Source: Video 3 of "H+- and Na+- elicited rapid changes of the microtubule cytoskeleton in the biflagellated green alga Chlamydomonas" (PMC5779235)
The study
The authors express the microtubule plus-end-binding protein EB1 fused to NeonGreen (EB1-NG), at about the endogenous level, in live Chlamydomonas reinhardtii, and test how the microtubule system behaves under different ionic and physical conditions.

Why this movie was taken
It is part of the first description of EB1-NG in wild-type cells, here in cells gradually flattened by the coverslip. EB1-NG is the only marker; it is commonly used to report growing microtubule plus ends. Contrast appears inverted, so signal is dark. Cortical microtubules arise from the basal body area at the apical end of the cell. Widefield imaging, 1 s exposures, typically 1 frame/s. The excitation light is on for about 100 s, off for about 30 s, and this is repeated; a label gives the light state. The clock is min:s and probably restarts with each light period (unsure). Single panel, several cells. Scale bar probably 5 µm, as in the matching figure. The medium is not stated.

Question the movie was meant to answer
Does the EB1-NG pattern in compressed cells change over time under excitation light, and does a dark interval affect it?

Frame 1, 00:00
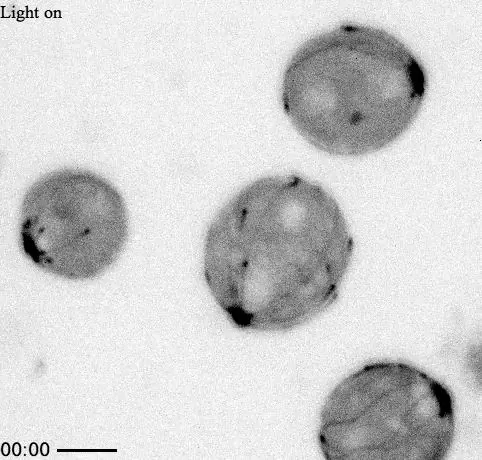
Each Chlamydomonas cell builds its cortical microtubules from the basal body area at its apical end, where the flagella also root, and sends them beneath the plasma membrane toward the opposite pole. EB1 binds the recently added, GTP-like tubulin at a growing plus end and falls off as that tubulin ages, so EB1-NG normally forms a short comet that lasts only while the end grows. Loss of comets would therefore suggest that growth has paused or ended, although bleaching or loss of focus could also dim them.

At the start of illumination, the cells look organised for active growth. EB1-NG is densely concentrated at one edge of each cell, most likely the basal body area, where many young ends and possibly EB1 held at the basal bodies overlap. Separate spots and short streaks lie along the cortex and across the cell face, as expected for individual plus ends far from the origin, while the grey cytoplasm probably includes unbound EB1-NG. In the lowest cell, faint long lines suggest weak binding along microtubule sides. One frame cannot show movement, so growth is inferred.

The experiment asks whether flattening plus excitation light changes this pattern, and whether darkness reverses the change.

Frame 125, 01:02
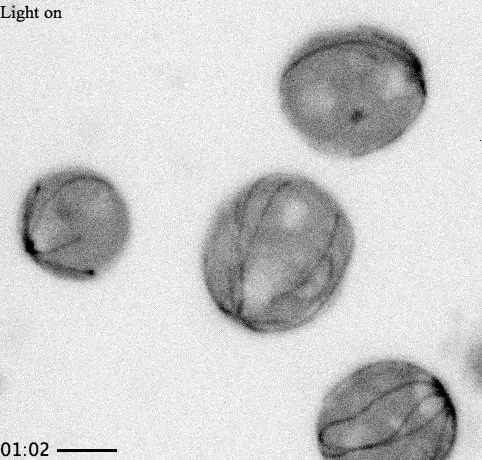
EB1-NG leaves most growing ends and spreads along the microtubule sides, so the cells are probably losing plus-end growth while keeping most of their arrays. In the central cell, the apical cluster shrinks mostly within the first half minute as long tracks emerge. One cortical spot there advances about 1.4 µm in 40 s, stops, then vanishes by about 57 s and leaves its microtubule in place, so this end slows and stalls rather than collapsing. Bleaching alone would not strengthen the tracks, although flattening may bring more cortex into focus, as the cells have widened slightly.

Fewer GTP-like caps would free EB1 for weak lattice binding; altered ionic conditions that raise its lattice affinity are another possibility. Light and compression cannot yet be separated.

The response is uneven: in the leftmost cell, two bright tips still move away from the apical region along opposite sides at about 3–4 µm/min, so growth continues there, while its long inward microtubule, already without a bright tip, begins to retract after about 50 s. The uppermost cell's fixed spot on its face is probably not a growing end, contrary to my earlier reading.

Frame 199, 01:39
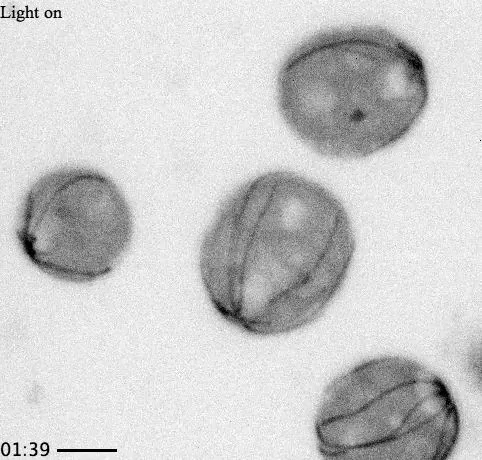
The cells keep most of their microtubules with EB1-NG along their sides, but the ends in the leftmost cell, the one that had held out, now part ways. Its lower microtubule goes on growing by about 1.3 µm, at roughly 2 µm/min instead of nearly 4, and its tip dims and then brightens again after about 80 s, so it probably rebuilds a GTP-like cap. Its upper tip advances until about 75 s, loses its EB1-NG, and the microtubule then draws back by about 1 µm while swinging toward the cell edge. The inward microtubule, which had begun to retract, shortens by a further 3 µm to near the basal body area, as expected for disassembly from its plus end. Loss of caps can therefore end in disassembly as well as stalling, and light does not stop every end.

In the central cell, the side branch beside one long track fades while the wavy tracks straighten, probably because flattening or internal forces move intact polymer. EB1-NG modestly re-concentrates at its apical origin late on, perhaps as new ends start there. The uppermost cell's apical cluster thins further, while the lowest cell's long microtubules barely change, suggesting they are stable. The light never went off, so recovery in darkness is untested.

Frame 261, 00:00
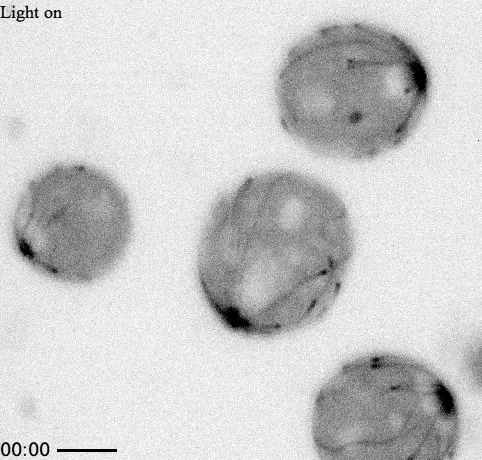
Darkness lets the cells restore the EB1-NG pattern typical of growth. After the interval without excitation, EB1-NG is again packed at every apical end, most strongly in the central and uppermost cells and least in the leftmost, whose compact cluster is no larger than before. Discrete spots reappear along the cortex and at the tips of faint microtubules, most clearly in the central and lowest cells. The long side-labelled tracks fade or vanish, so EB1 has probably left the lattice for renewed GTP-like caps; some microtubules, such as the leftmost cell's long pair, may instead have disassembled.

The cells are 2–4% broader than before the dark interval, so flattening went on while the pattern recovered. This favours excitation light as the reversible trigger, though compression may still sensitise the cells. Recovery also rules out bleaching as the main cause and shows that the growth machinery was not permanently damaged. A light-induced ionic or oxidative change that clears in darkness is one possible mechanism.

The uppermost cell's fixed spot persists, supporting its reading as something other than a growing end. The recovery itself happened unseen, and whether the restored tips move remains to be shown.

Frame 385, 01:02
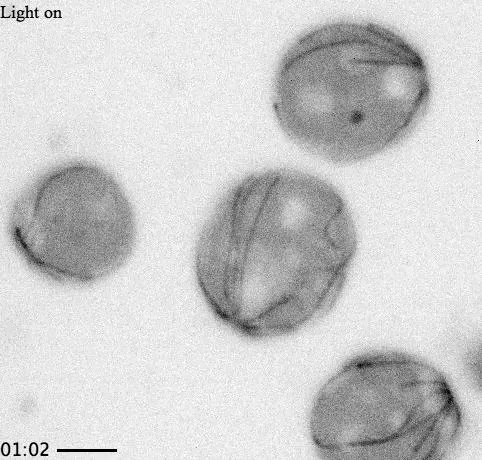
Renewed illumination drives the cells through the same transition, but growth first runs on for about half a minute, so the tips restored in darkness were truly growing. In the leftmost cell, the EB1-NG tip on the lower side advances about 1.6 µm in 36 s, nearly 3 µm/min, then loses its cap and retracts within some 20 s. The uppermost cell's inward microtubule gains about 1 µm until roughly 40 s and begins to shorten near 50 s. The central cell's diagonal microtubule loses its tip spot, then shortens by about 3 µm from 35 s on. Growth followed by cap loss and depolymerisation explains all three, although tilt out of focus could contribute.

Meanwhile EB1-NG leaves the apical clusters mostly within 20–40 s, most peripheral tip spots fade, and microtubule sides become labelled. In the central cell, tracks spanning the cell emerge along their lengths without a tip sweeping across, so the polymer was probably already there with little EB1 bound. The leftmost cell's upper arc appears the same way, weakening my suggestion that its long microtubules had disassembled. In the uppermost cell, an antapical cortical spot creeps about 1.5 µm, mainly in the first half, probably a slowing plus end.

The repeat makes a reversible effect of excitation light more convincing than gradual compression; how light acts remains unresolved.

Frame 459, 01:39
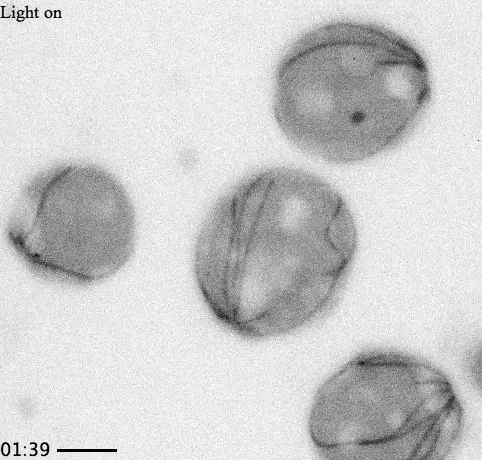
Continued excitation light keeps the cells in a low-growth state, and some microtubules now shorten while most of the long, side-labelled array persists. In the uppermost cell, a short microtubule pointing inward from the apical region retracts steadily by about 2 µm, probably from its plus end and with no bright EB1-NG cap. This is slow compared with the rapid collapse typical after catastrophe in many other cells, so partial stabilisation is possible, although tilt out of focus could mimic shortening. The same cell's antapical spot fades without further advance, and the lowest cell's bright tip dims late while its microtubule remains, fitting loss of caps from stalled ends.

The central cell's diagonal microtubule keeps shortening and fading. In the leftmost cell, the upper arc straightens as its far end recedes, suggesting bending or shape change combined with shrinkage. An EB1-NG spot strengthens late on its lower microtubule near the apex, perhaps a new growing end, but it does not clearly advance.

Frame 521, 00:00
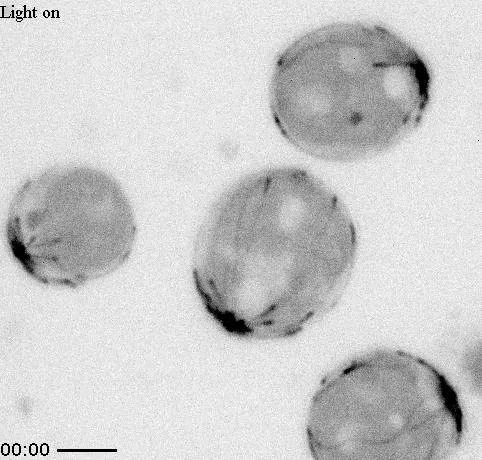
A second dark interval returns the cells to the growth pattern, so the switch is repeatable and the growth machinery survives two rounds of excitation. EB1-NG is again densely packed at every apical end, and short comet-like streaks fan out from it in the leftmost and central cells, probably young microtubules newly started or regrowing from the basal body area. The cells remain as broad as before, so recovery does not require release of compression.

Some old polymer has clearly survived: the uppermost cell's arc and the lowest cell's long microtubules remain faintly visible along their former paths, and a spot now marks the arc's far end. There, EB1 has probably moved from the lattice to a renewed GTP-like cap. The uppermost cell's short inward microtubule, which had been retracting, now carries a strong tip, suggesting rescue or replacement. The leftmost cell's upper arc is no longer evident, through disassembly or simply loss of side-bound EB1. Growth resumed unseen, so its timing is unknown.

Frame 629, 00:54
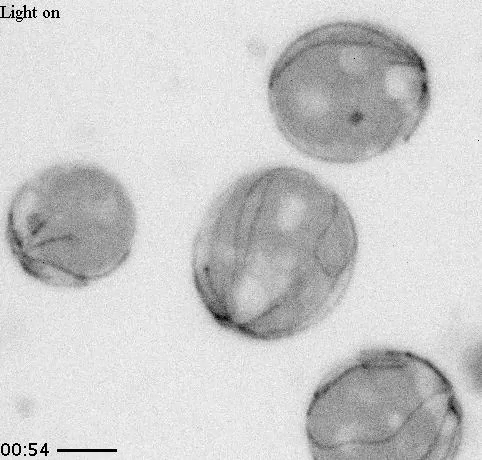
The third light exposure lets growth run briefly before shutting it down, so this interval catches plus ends slowing and then reversing. In the central cell, an inward-pointing EB1-NG tip near the apex advances about 0.7 µm in the first 9 s, then only about 0.5 µm more over the next 20 s; it fades, and its microtubule begins to shorten after about 45 s. The leftmost cell's inward microtubule gains roughly 1 µm, stalls near 40 s, and loses its bright tip. As after the first dark interval, the restored pattern included truly growing ends.

As caps disappear, EB1-NG drains from the apical clusters, mostly by 36 s, and labels microtubule sides, including curved tracks that emerge in place within the central cell. The uppermost cell's short inward microtubule grows by about 1.1 µm until about 20 s, then retracts at some 5 µm/min to lose roughly 2.4 µm, consistent with cap loss followed by depolymerisation, although tilt could contribute.

Side labelling has not revealed the leftmost cell's upper arc again, so that microtubule probably did disassemble. A third similar response strengthens the case for light as the trigger, with the mechanism still unknown.

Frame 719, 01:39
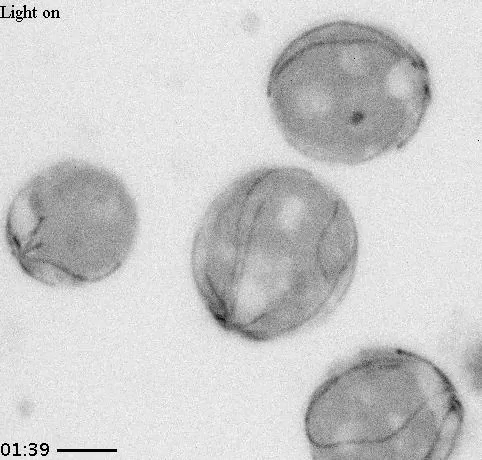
Sustained light keeps most plus ends without bright EB1-NG caps, and stalled microtubules now disassemble. In the leftmost cell, the inward microtubule that had stalled retracts about 2.4 µm toward the basal body area, at a nearly steady 4 µm/min until about 01:24 and more slowly after that. Catastrophe followed by slowing on a more stable or EB1-decorated lattice could explain this. Its neighbour holds its tip nearly fixed and ends up labelled along its length, so the microtubules share a cytoplasm but not a fate.

The central cell shows the same split. Its inward-pointing microtubule, already shortening, loses another 1.5 µm or so, whereas a second one near the apex, toward the opposite side, loses its tip spot while its length remains, indicating arrest rather than collapse. Growth is not abolished everywhere: in the uppermost cell, a cortical end on the side nearest the central cell creeps forward roughly 1 µm in 45 s and keeps an EB1-NG tip.

The lowest cell's long microtubule loses visibility next to the apex from about 01:16, while its distal part persists. Local loss of focus is likely, though release or severing near its origin is possible.

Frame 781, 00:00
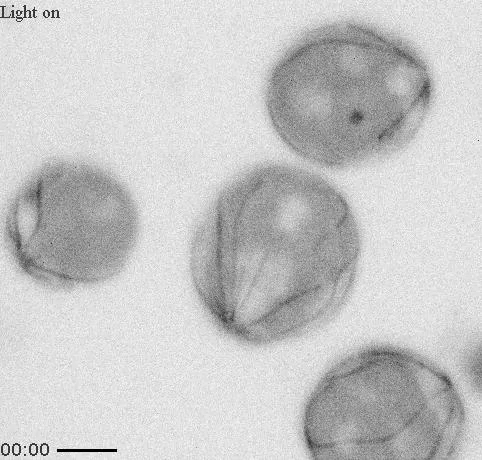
The third dark interval fails to restore the growth pattern. EB1-NG is no denser at any apical end than when the light went off, few discrete tips stand out, and microtubule sides stay labelled, unlike after the two earlier dark periods. Bleaching is an unlikely cause, because the cytoplasmic signal is as strong as before; cumulative light stress or continued compression may be blocking recovery, as the cells have widened by another 2–3%, and a slight focus change could contribute.

The visible array has nevertheless changed. In the central cell, a straight, strongly labelled microtubule runs almost 10 µm from the apex along one side. Growing that from the short ones seen there before would need about 15 µm/min, several times faster than any end has advanced here, so an older microtubule more likely moved into view; one on a similar path was labelled late in the second exposure. The diagonal one, now labelled to a distinct end, could have regrown or been refocused. The leftmost cell's short inward pair is replaced by a longer track beside the pale vacuole-like region, and the uppermost cell's cortical track lies straighter and farther inward, probably shifted by flattening.

The central cell's curved track opposite the apex is mostly gone, whereas the lowest cell's long microtubule persists. The switch is therefore not as reliably reversible as I had concluded.

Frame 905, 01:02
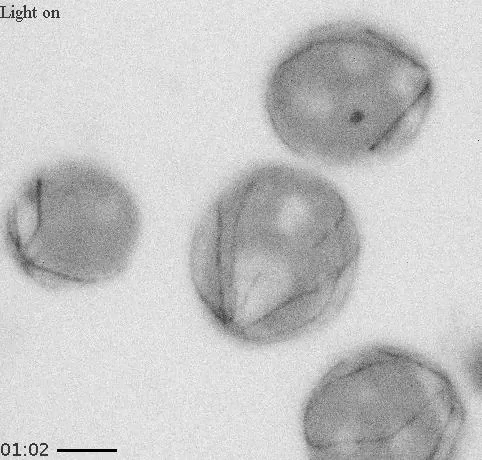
The cells enter this fourth exposure already in a low-growth state, so light produces only a muted transition. The apical EB1-NG clusters start sparse and thin further, while the long, side-labelled arrays of the central cell mostly hold their length and position, as expected for arrested but stable polymer.

Slow growth persists at a few ends. In the uppermost cell, the inward microtubule lengthens by about 1 µm in 62 s and carries a small EB1-NG spot at its tip throughout, so it keeps a GTP-like cap even as its shaft is labelled. In the leftmost cell, the microtubule beside the vacuole-like region shortens by about 0.7 µm in the first 12 s, then regains about 0.9 µm by 60 s as EB1-NG gathers near its end. This looks like a rescue, although bending could mimic part of it. Shrinkage and regrowth thus remain possible under light.

The central cell's thin microtubule crossing its pale region fades and loses about 1 µm from its far end; disassembly is likely, but tilt could contribute. The lowest cell's long microtubule also dims without clearly shortening, consistent with EB1 loss or a focus shift.

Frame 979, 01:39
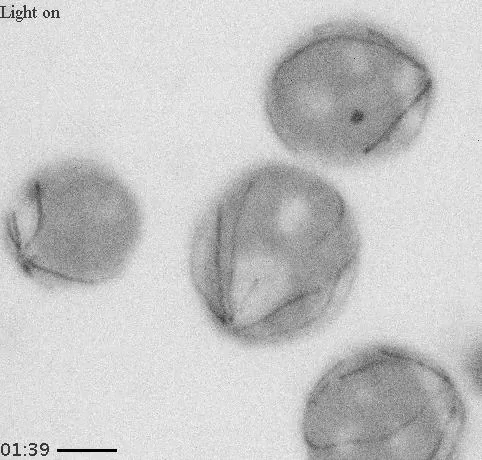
The cells stay in the low-growth state, and their arrays now mostly hold or bend, with only small gains and losses at a few ends. In the central cell, the long side-labelled microtubules keep their length, and the apical EB1-NG cluster stays small, so most plus ends appear arrested on stable polymer.

One end still grows. In the uppermost cell, the inward microtubule creeps forward about 0.5 µm in 37 s with a small EB1-NG spot still at its tip, about as slowly as over the previous minute. Slow tubulin addition can therefore still maintain a small GTP-like cap.

In the leftmost cell, the microtubule beside the vacuole-like region stops growing and bows, and its tip draws back by about 0.4 µm, suggesting that an intact filament is being bent by motors, cytoplasmic movement or flattening, perhaps with slight shortening.

The central cell's remnant in its pale region loses almost 1 µm more from its far end while straightening, which supports slow disassembly, although tilt cannot be excluded. The lowest cell's long microtubule remains traceable, so its earlier dimming was not disassembly.

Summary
Chlamydomonas cells grow cortical microtubules from the apical basal body area, and EB1 marks growing plus ends by binding their young, GTP-like tubulin. At the start of exposures one to three (each at 00:00), EB1-NG was packed at the apex and in discrete tips, and in all three some tips visibly advanced, at up to about 4 µm/min, before slowing, confirming growth. Within about 20–40 s of light, most apical clusters thinned, most tips faded, and EB1-NG labelled microtubule sides, a pattern that lasted to 01:39. Most long polymer persisted, probably arrested, while some microtubules shortened by 2–5 µm at about 4–7 µm/min and a few ends kept growing slowly with EB1-NG at their tips. After two dark intervals the growth pattern returned; after the third it did not, and the fourth exposure began and ended side-labelled. Over the whole movie the cells widened by roughly 10–16% in diameter, including about 2–4% across most dark intervals. Shifting of EB1 from lost caps to the lattice fits this best; higher lattice affinity could contribute.

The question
The movie answers partly. Under excitation light, EB1-NG changes reproducibly from apical clusters and comets to side-labelled microtubules: compare the third exposure at 00:00 and 01:39. Darkness is followed by return of the comet pattern, as the second and third 00:00 frames show. The change is therefore reversible, and bleaching cannot be its main cause; the cytoplasmic signal also falls by no more than about 6% within an exposure. Recovery fails before the fourth exposure, whose 00:00 frame already shows long labelled sides and small clusters. Compression alone does not explain reversal, because the cells did not narrow as the pattern recovered, but it may sensitise cells or prevent late recovery. Recovery was never imaged, and neither unilluminated compressed cells nor illuminated uncompressed cells are shown here. Another movie of this study shows a wild-type cell passing from side labelling back to comets during apparently continuous imaging, so light need not hold every cell in this state.

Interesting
Recovery works twice and then fails. Accumulated light damage or flattening could explain it; bleaching is unlikely, since the cytoplasm stays as bright across that dark interval. I am sure of the failure but not the cause. Varying dark time and light dose at fixed compression would separate them.

Microtubules in one cell differ in fate. In the third exposure, one of the leftmost cell's inward microtubules retracted and then slowed while its neighbour held its length; in the second, another grew for half a minute and then collapsed. Local stabilisation, perhaps by tubulin modification or EB1 on the lattice, could explain the survivors. I am moderately sure, since tilt can mimic shortening. Three-dimensional imaging with labelled tubulin, then staining for acetylated tubulin, would test it.

The uppermost cell's spot stays fixed through all four exposures and does not fade relative to the cytoplasm, even as its tips fade. It could be an EB1 aggregate, EB1 at a stable structure, or autofluorescence, perhaps from the eyespot. I am confident that it is not a growing end but unsure of its identity. Untagged cells, spectral imaging and an eyespot marker would distinguish these.

